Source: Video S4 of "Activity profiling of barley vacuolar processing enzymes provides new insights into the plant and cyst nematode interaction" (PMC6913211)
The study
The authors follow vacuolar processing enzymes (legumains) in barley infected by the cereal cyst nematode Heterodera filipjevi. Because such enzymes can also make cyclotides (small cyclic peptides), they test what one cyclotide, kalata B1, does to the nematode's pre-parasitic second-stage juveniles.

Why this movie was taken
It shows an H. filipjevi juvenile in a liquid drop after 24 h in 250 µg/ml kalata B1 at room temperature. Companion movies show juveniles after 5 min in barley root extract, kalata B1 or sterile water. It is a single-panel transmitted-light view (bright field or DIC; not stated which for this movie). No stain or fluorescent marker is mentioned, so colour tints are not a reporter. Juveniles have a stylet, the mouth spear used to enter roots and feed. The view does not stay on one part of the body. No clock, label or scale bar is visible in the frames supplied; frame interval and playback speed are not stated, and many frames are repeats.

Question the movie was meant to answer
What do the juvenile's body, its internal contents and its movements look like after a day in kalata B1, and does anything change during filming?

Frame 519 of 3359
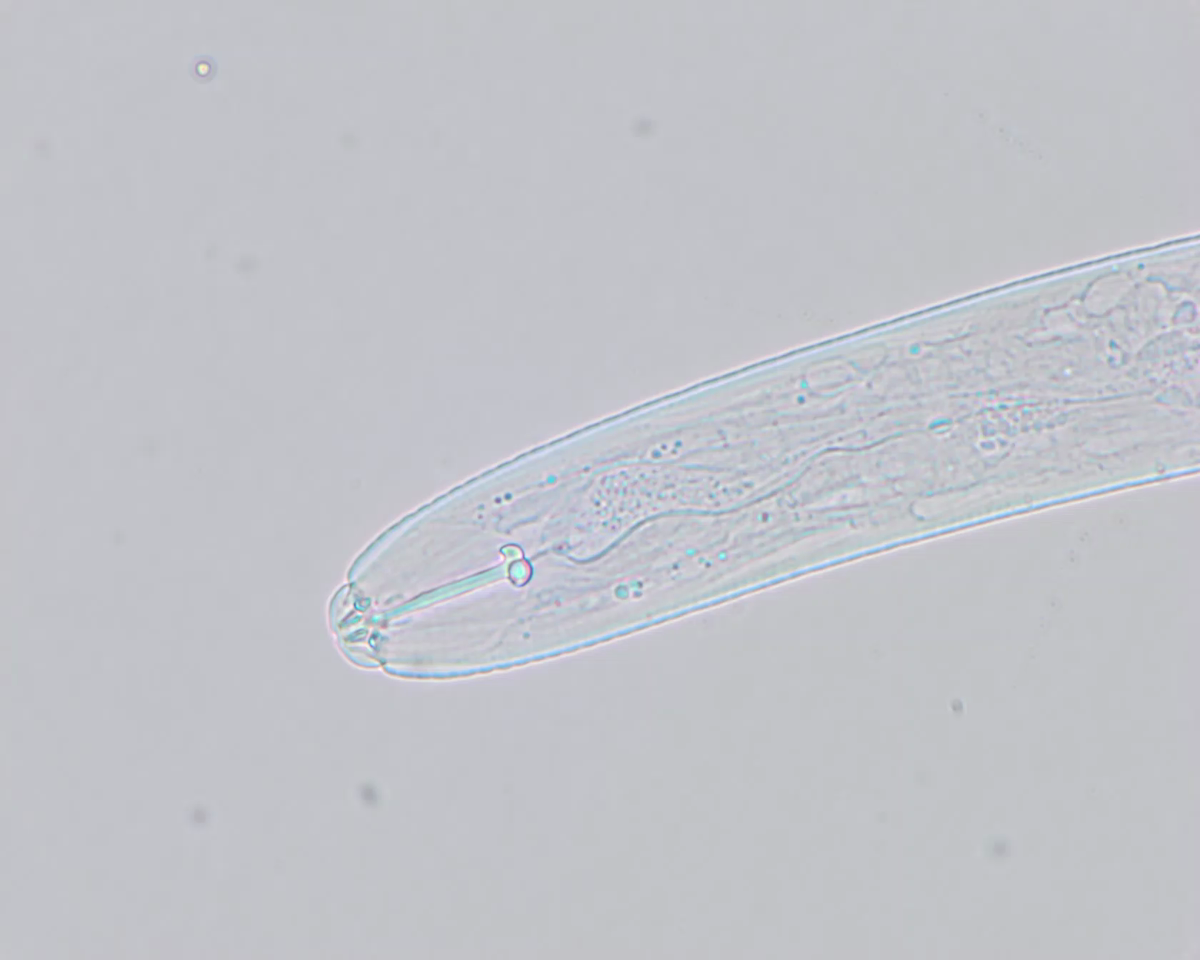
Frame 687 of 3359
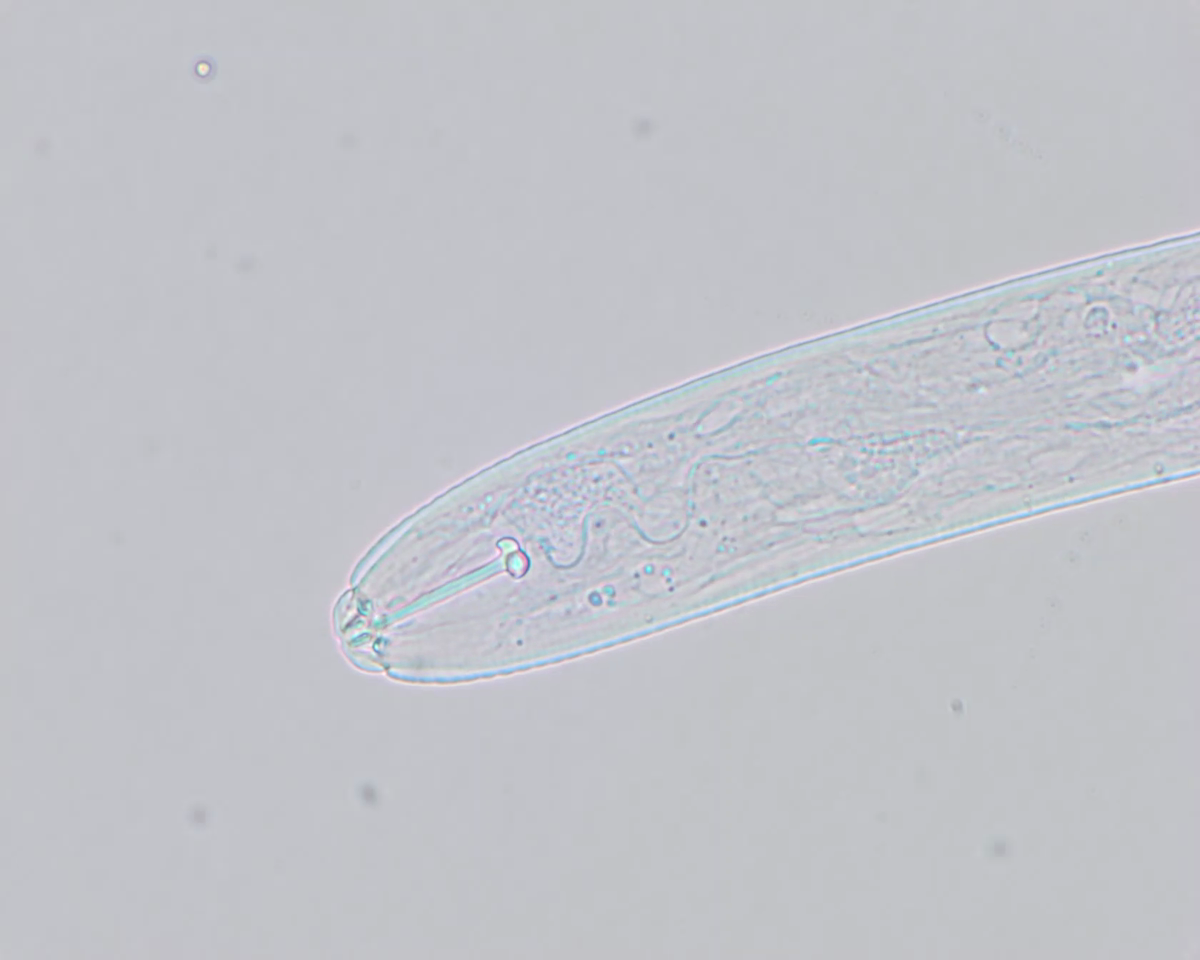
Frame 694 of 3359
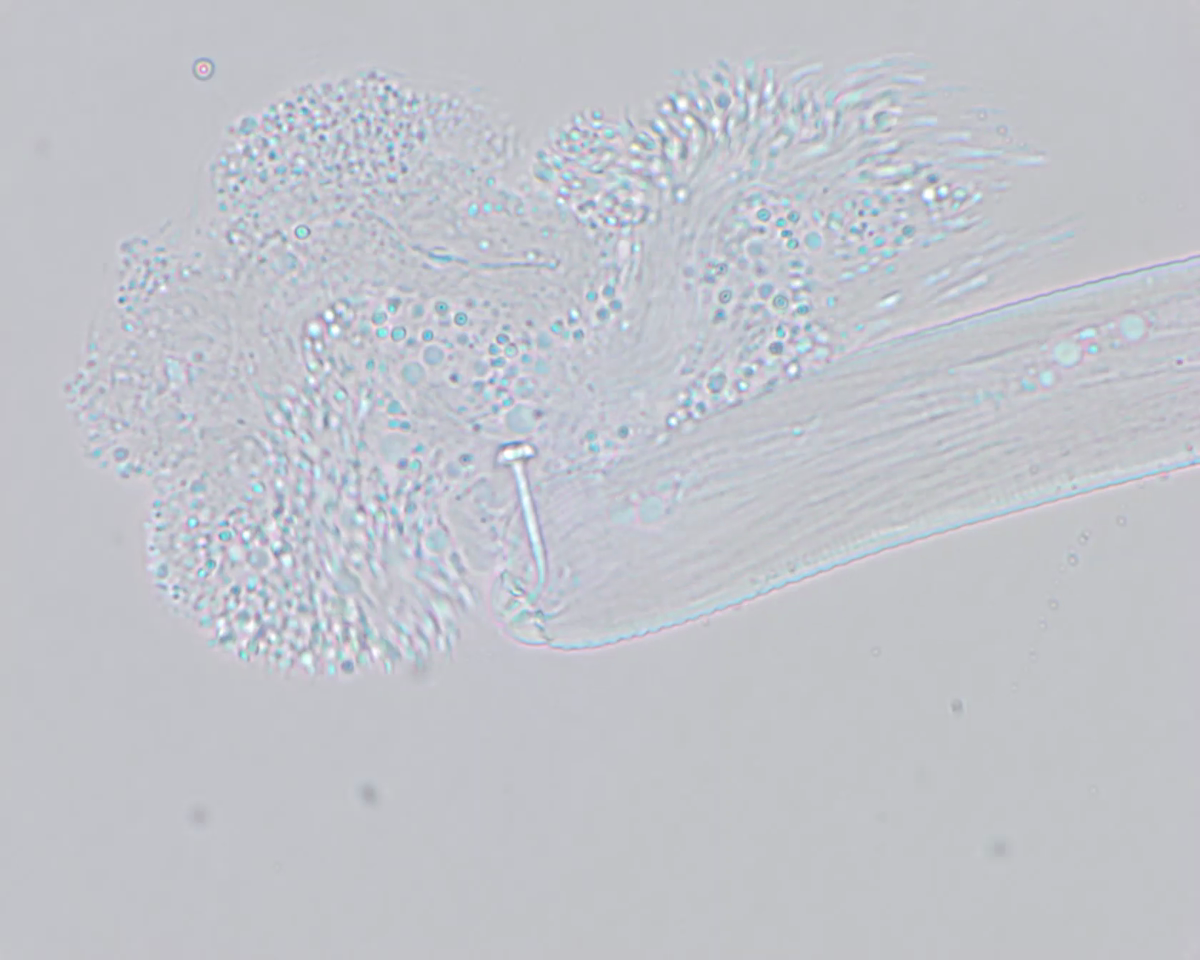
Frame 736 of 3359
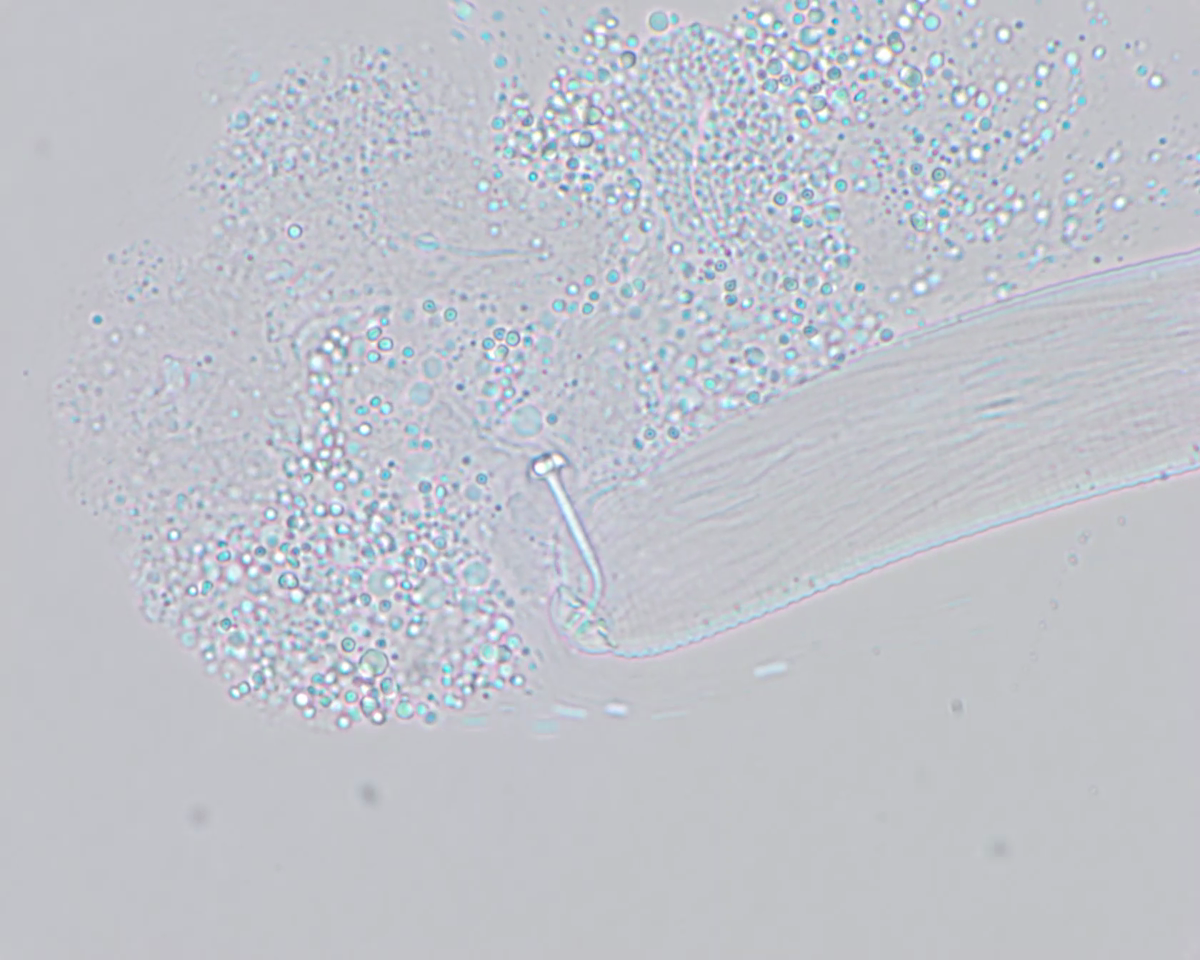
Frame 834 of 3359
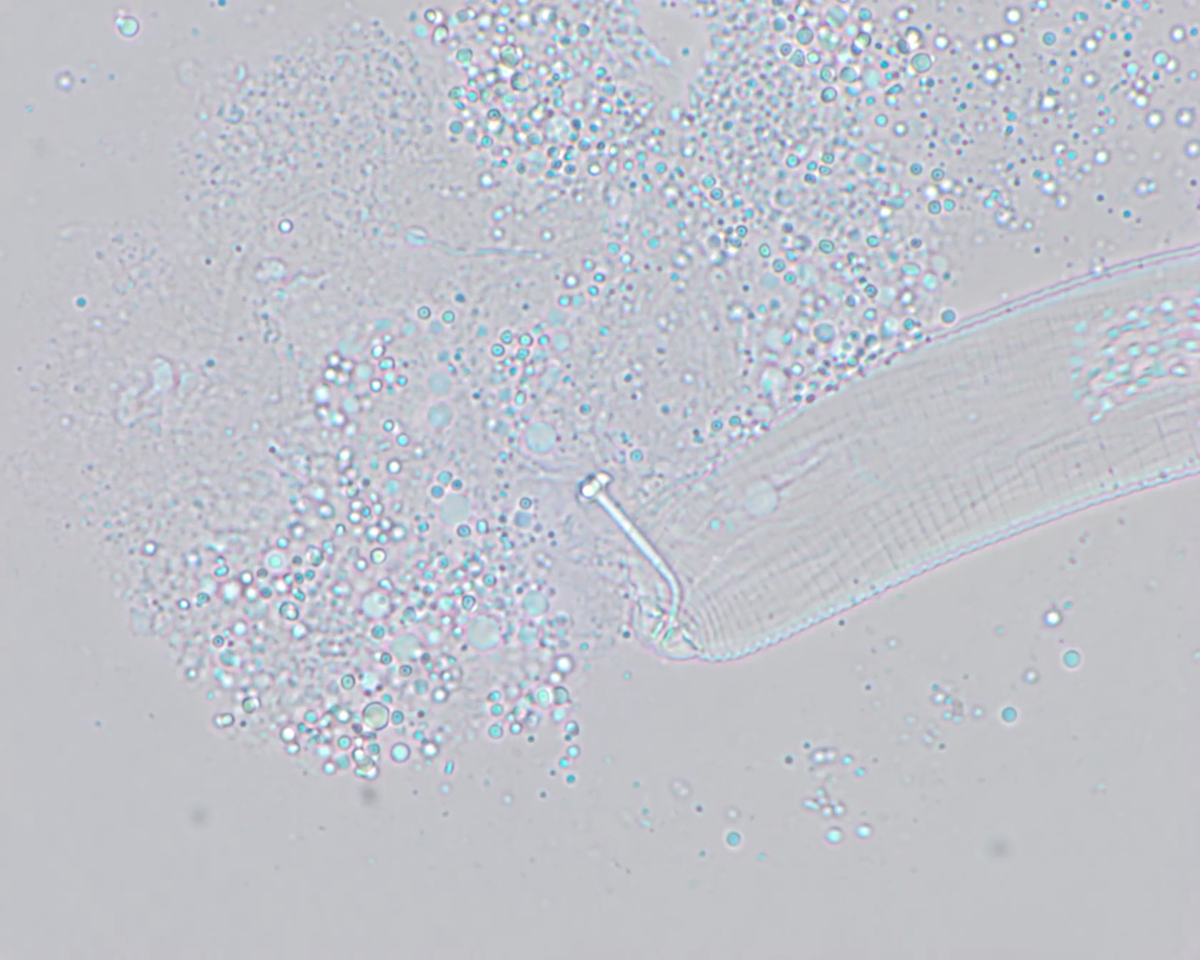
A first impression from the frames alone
Rupture is confined to one side behind the lips while the stylet tip stays anchored. Frames: at 687 the outline is continuous. At 694 one flank behind the lips is open, the stylet has swung sideways with its knobs outside, and its tip is still held in the head framework. The wall elsewhere in view stays continuous to 3333. Established knowledge: the lip framework is stiff and the stylet protractors insert there. Inference: the junction of stiff head and flexible annulated wall may be the weakest part of a pressurised tube, or a site of local weakening by the cyclotide. The protractors or their attachments must have torn or stretched greatly.

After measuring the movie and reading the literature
Worm bursts beside its mouth spear
After a day in kalata B1 one nematode juvenile bursts through one side of its neck close behind the head, and its mouth spear swings out while the tip stays fixed in the head; the paper already reports the burst and roughly where it happens, and why it fails there is untested.

The cause of the breach site is untested: there are no sections, no breach map and no burst without cyclotide. What can be checked is the event itself.

At frame 685 the juvenile is whole; by 697 its contents are outside, one flank of the neck is open, and the stylet has swung out with its knobs among granules while its tip stays in the lip framework. Frame 691 looks like a double image, although a simple blend fits it poorly. Optical dust and a particle in the medium stay still until the burst, so the change belongs to the worm.

The first reader's location must be loosened. The opposite flank remains joined to the lips. The open flank cannot be traced from near the lips to about one stylet length back, and granules hide its front margin. In Fig. 6d, a second burst juvenile at 1 mg/ml, the gap is again on one side, beside the knobs, with the stylet tip held; but a stub of wall remains behind the lips. So 2 of 2 visible bursts share a one-sided neck opening and a held tip, while failure at the lip joint is unresolved in one and contradicted in the other. No other breach was seen in sharp frames, but much of the pan is blurred and the tail tip is unseen.

There is a prelude. Between 643 and 655 the body widened at 4 of 4 stations and the pharyngeal lumen buckled, 36-48 frames before rupture. Contraction, a fluid surge or a squeeze could each do this. Compression remains a serious rival: this animal is about 1.3 times as wide as the one in water and 1.15 times that in 5-min kalata, one animal each; it stays wide when emptied; and the medium particle changed slightly in contrast before the burst. Against it, that particle did not shift in plane.

No rupture appears in sampled frames of 3 of 3 other movies, but all are 5-min exposures and do not test the point.

The paper already reports forward flow of granules and a cuticle break between stylet and metacorporal pump. Rupture in nematode methuosis is known, and swollen C. elegans usually fail at the vulva. What remains is descriptive detail. A weak neck wall is a reasonable inference from two kalata-treated animals, no more. Fig. S1 was not opened.

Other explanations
1. Compression (coverslip, objective, drying). For: at roughly 400-575 px behind the lips the body is 232-235 px wide, against about 180 px at about 500 px in water (S3) and about 201 px in 5-min kalata (S2); one animal each, positions only approximately matched, scale assumed equal. Abrupt widening before the burst; emptied body still about 205-245 px wide; the medium particle's contrast rose from 5.7 to 6.6 before the burst, so focus or height did change slightly. Against: no in-plane movement of that particle during widening; authors report no such destruction in water or root extract. Swelling could also give a wide body. About 35% as contributor.
2. Contraction or fluid surge from behind as trigger. For: internal shift at 643-655 with the medium still. Not separable from a squeeze outside the view. About 40% as trigger.
3. Local cyclotide damage to the neck wall. No direct evidence; no non-cyclotide burst to compare. About 15%.
4. Exit through a natural opening such as the excretory pore. Established knowledge puts it well behind the metacorpus; the gap lies within about one stylet length of the lips. About 3%.
5. Splice or encoder artefact. Dust and the medium particle persist through the event. Under 2%.

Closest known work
Nearest: PMC6913211 (source, opened in passages). Same event and approximate site. Left as new: description of the one-sided gap, the pivoting stylet with its tip held, the width jump before rupture, and the match with Fig. 6d; these are details, not a new phenomenon.
PMC5533787 (opened in passages): iodoindole methuosis in pinewood nematode with vacuole rupture and release outside; no neck breach described in the passages read.
PMC11376546 (opened in passages): review; cuticle rupture listed as part of nematode methuosis, no site given there.
PMC4874355 (opened in passages): C. elegans fmo-4 mutants swell in water and eviscerate, usually at the vulva; precedent for pressure failure at a preferred site, with a different site and cause.
Six searches returned no paper evidently describing an anchored stylet after a neck burst; only titles and openings were screened.

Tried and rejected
Frame 691 as a stage of tearing: set aside as a double image, though the blend fit was poor (33%). Phase correlation on body patches after 643 was unreliable because contents rearranged; edge widths were used. Some post-burst widths (157 and 270 px at 3049) came from misaimed axes and are not used. Gain 1.6 saturated the view. Width gain at the first station before 643 (up to 6.8 px) is not counted: the head was drifting forward by about 12 px, which alone widens a fixed station on a tapered body. An initial guess of 1.7 times normal width was dropped: measured about 1.15 times S2 and 1.3 times S3. The front margin of the tear was not resolved.

